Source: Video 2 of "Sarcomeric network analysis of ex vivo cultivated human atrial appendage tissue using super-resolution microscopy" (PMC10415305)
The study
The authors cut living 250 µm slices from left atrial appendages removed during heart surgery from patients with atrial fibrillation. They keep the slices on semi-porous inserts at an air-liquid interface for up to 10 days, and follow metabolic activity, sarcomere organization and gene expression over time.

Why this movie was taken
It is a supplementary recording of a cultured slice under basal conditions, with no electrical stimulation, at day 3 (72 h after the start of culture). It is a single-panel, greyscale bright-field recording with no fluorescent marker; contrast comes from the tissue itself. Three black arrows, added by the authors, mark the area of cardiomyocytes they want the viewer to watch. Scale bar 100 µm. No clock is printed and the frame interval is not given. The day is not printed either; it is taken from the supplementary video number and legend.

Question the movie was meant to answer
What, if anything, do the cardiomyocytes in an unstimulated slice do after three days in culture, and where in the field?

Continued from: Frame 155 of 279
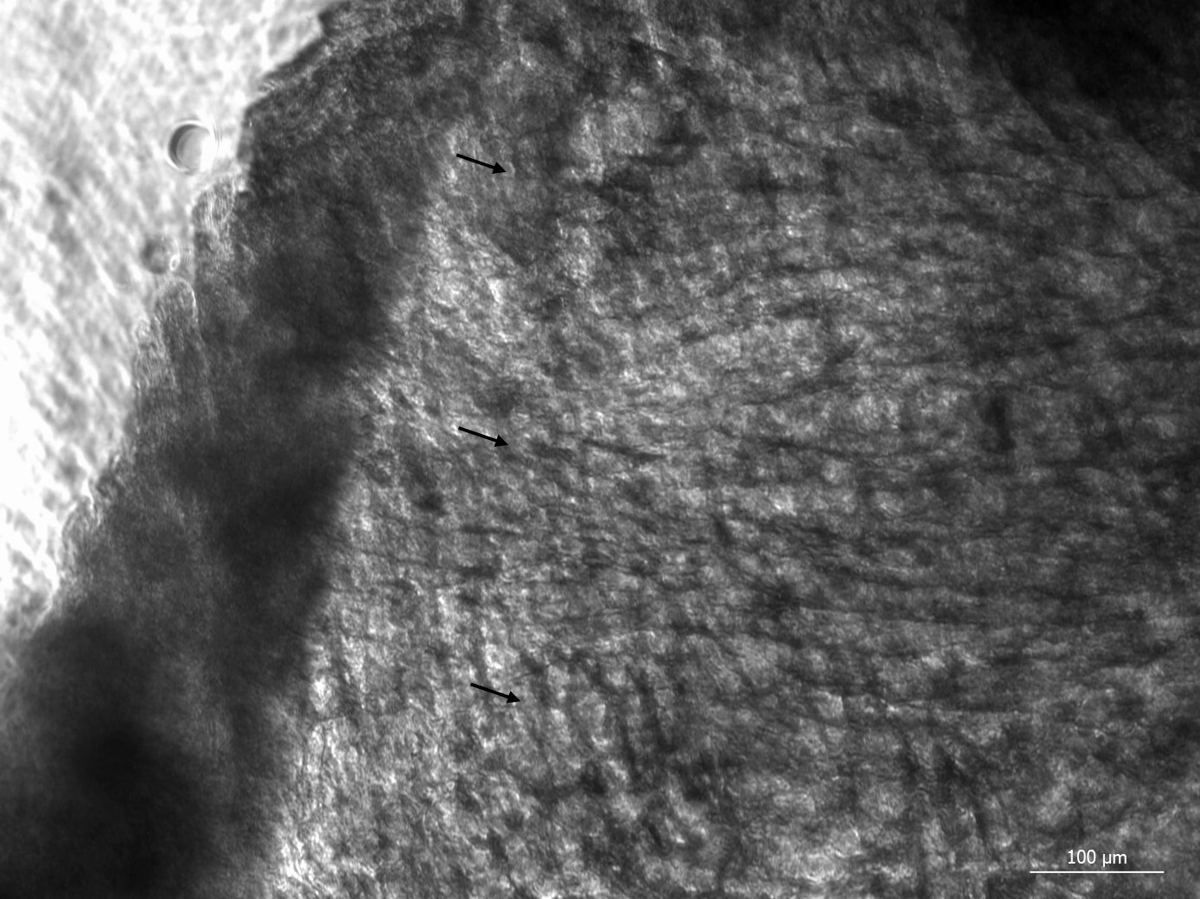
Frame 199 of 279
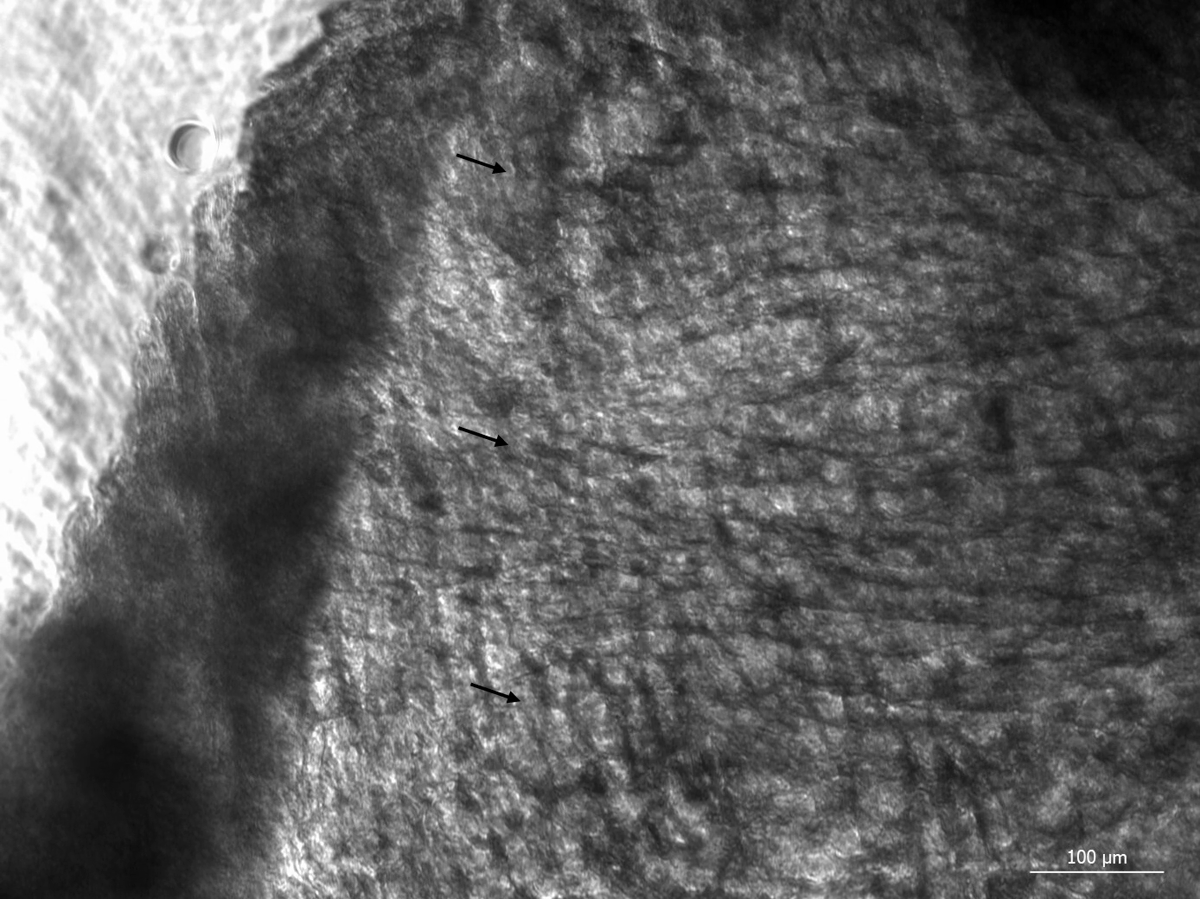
The strip of myocytes still beats as one unit, with swings near frames 156, 166, 176, 181, 187 and 197. The strongest runs from about frame 161 to 166, when the ends move apart by more than 2 µm; around frames 176 to 181 the movement is smaller and the interval only five frames, so the rhythm remains irregular.

The dark streak by the middle arrow lies across the moving strip, so its changing definition near frames 189 to 199 fits the beat and does not show that new tissue has joined. It sits near the place where the muscle above and below moves in opposite directions. That makes its own movement along the strip small although tissue on both sides is active.

The flanks and the edge band are pulled in step, with no delay I can resolve and with falling size. This is what passive stretch would give; recruitment should instead make distant strands shorten on their own. The deep strands do not.

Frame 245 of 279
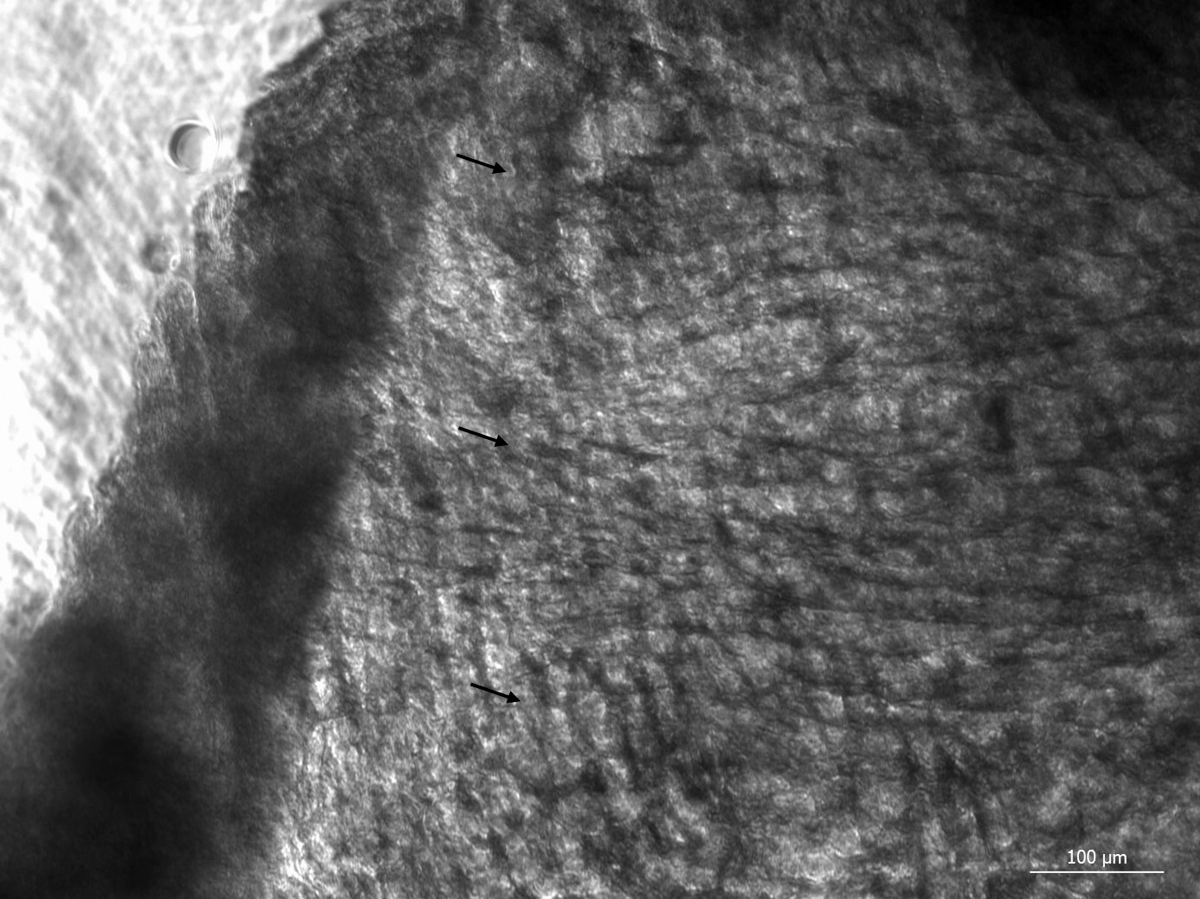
The strip of myocytes beats strongly through this interval, with swings near frames 206, 215, 225 and 239. The spacing stretches from 9-10 frames to fourteen before the last, and that beat is among the largest: from frame 233 to 239 its ends move apart by more than 2 µm and its sides close in by over 0.6 µm.

The movement has an ordered pattern. Muscle by the upper and lower arrows moves in opposite directions along the strip, while tissue on either side moves towards the strip and away from it in the same rhythm. Such order over several hundred micrometres favours many myocytes being activated together, probably through gap junctions, over calcium waves wandering separately in single cells. Mechanical coupling to one strong part could imitate some of this synchrony, so voltage or calcium imaging would be needed.

Deeper strands remain at rest, and the strip returns after each beat, so there is no contracture or slice-wide beat.

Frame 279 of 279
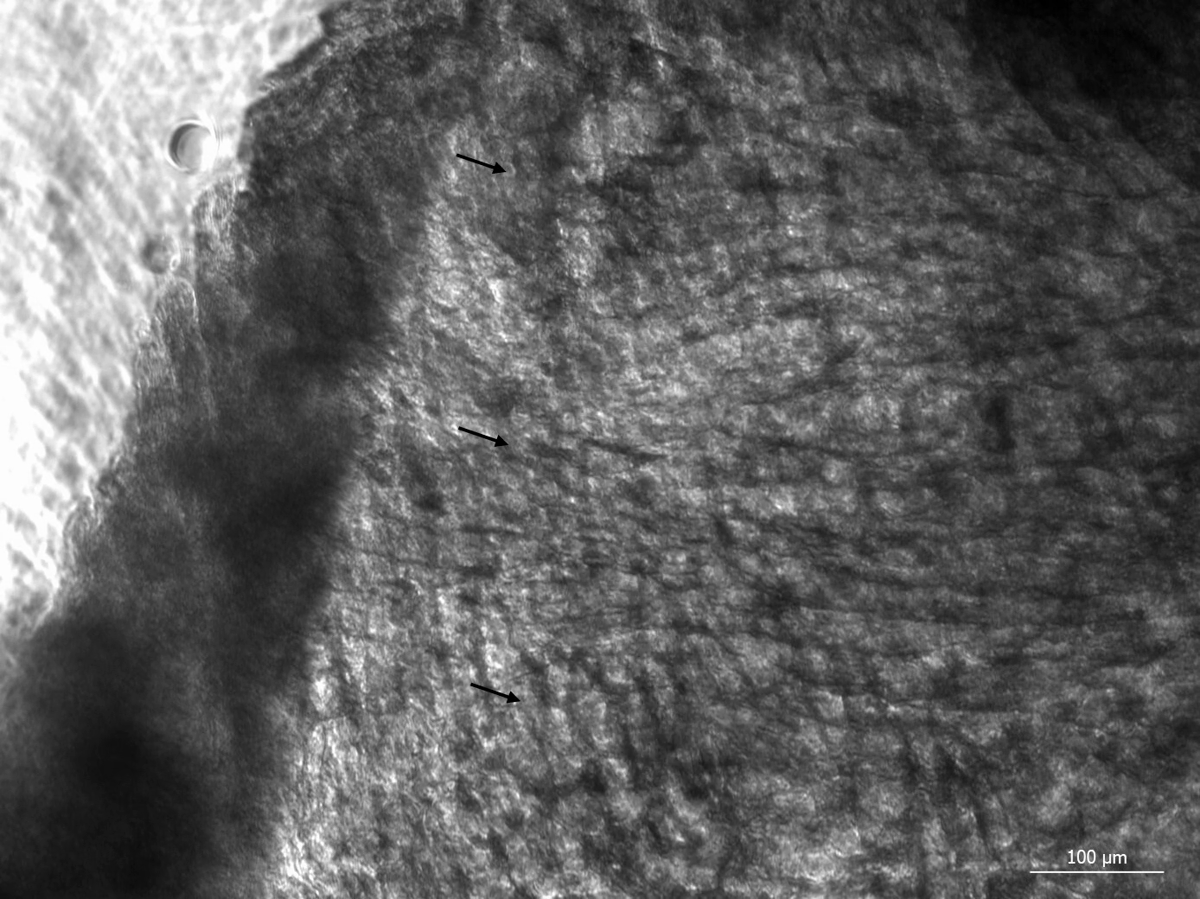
The strip of myocytes is still beating when the recording ends, with swings near frames 248, 256, 265 and 276. After frame 276 the movement reverses once more, and the last frames catch the ends of the strip approaching each other. The swings are as large as in earlier coordinated stretches, so there is no run-down. The clearest displacement is beside and beyond the lower arrow, where the muscle moves by up to about 1.6 µm; by the upper arrow it moves about 0.5 µm in the opposite direction.

On day 3, without pacing, these cells can therefore still be triggered, release and clear calcium, and cycle cross-bridges. The extended synchrony makes a shared electrical trigger the likeliest explanation, but its source is not visible. An ectopic focus driven by sodium-calcium exchange, abnormal automaticity or a small re-entry circuit would all be possible. The quiet muscle deeper in the slice need not be dead; pacing would test whether it can still contract.

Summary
Atrial myocytes normally rest until a wave from the sinus node depolarizes them. Calcium entry then triggers calcium release from the sarcoplasmic reticulum, and myosin shortens the cell until calcium is pumped away. This day-3 slice has no node and no pacing, so any activity must start within it.

A long strip of myocytes beats from start to finish. It lies alongside the dense edge band, 50-100 µm deeper than the arrow tips, and extends for about 600 µm past all three arrows. In each cycle its ends move apart while its sides draw in, then both reverse. The lower part swings by about 1 µm in a typical beat and the upper by about 0.4 µm in the opposite direction, in the same frame. I count about 32 swings, 5-14 frames apart (median nine). From about frame 13 to 34 the coordinated movement fell to a third while fine texture kept changing, then recovered. Flanks and edge band were pulled passively. Deep strands stayed still, and there was no run-down or lasting shortening. Without a frame interval, no rate can be given.

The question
The movie answers it. Some myocytes in the unstimulated slice contract spontaneously and repeatedly after three days, in one connected strip marked by all three arrows, with the largest movement beside and beyond the lower one. The reversals at frames 3-8 and 8-12 already show two beats. Spontaneous contraction before pacing has also been seen in other human atrial slices (PMC9985600). Which phase is shortening is uncertain, because the fibre direction inside the strip is not resolved. Stillness elsewhere does not show that those cells are dead.

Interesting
1. The strip beats together, yet muscle just inside it stays quiet. A narrow source may be unable to excite a large resting mass, a known cause of conduction failure (PMC4217357), or collagen may insulate it. I am confident of the confinement, unsure of its cause. Voltage mapping, then collagen and connexin 40/43 staining of the same site, would test this. The streak by the middle arrow is not a border: muscle on both sides moves in time, in opposite directions.

2. Coordination failed for about twenty frames and returned. Cells may have fired out of step and then resynchronised, as calcium waves can in rat trabeculae (PMC6062622). Confidence is moderate for the event, low for the mechanism. Simultaneous calcium and voltage imaging would test it; blocking ryanodine receptors should stop store-driven triggers.

3. In the authors' day-0 recording several separate regions move, with little correlation between them; here one strip moves as a unit. This might reflect recoupling or loss of other sources during culture, but it may only be a different field or slice. Following the same field daily would test it.

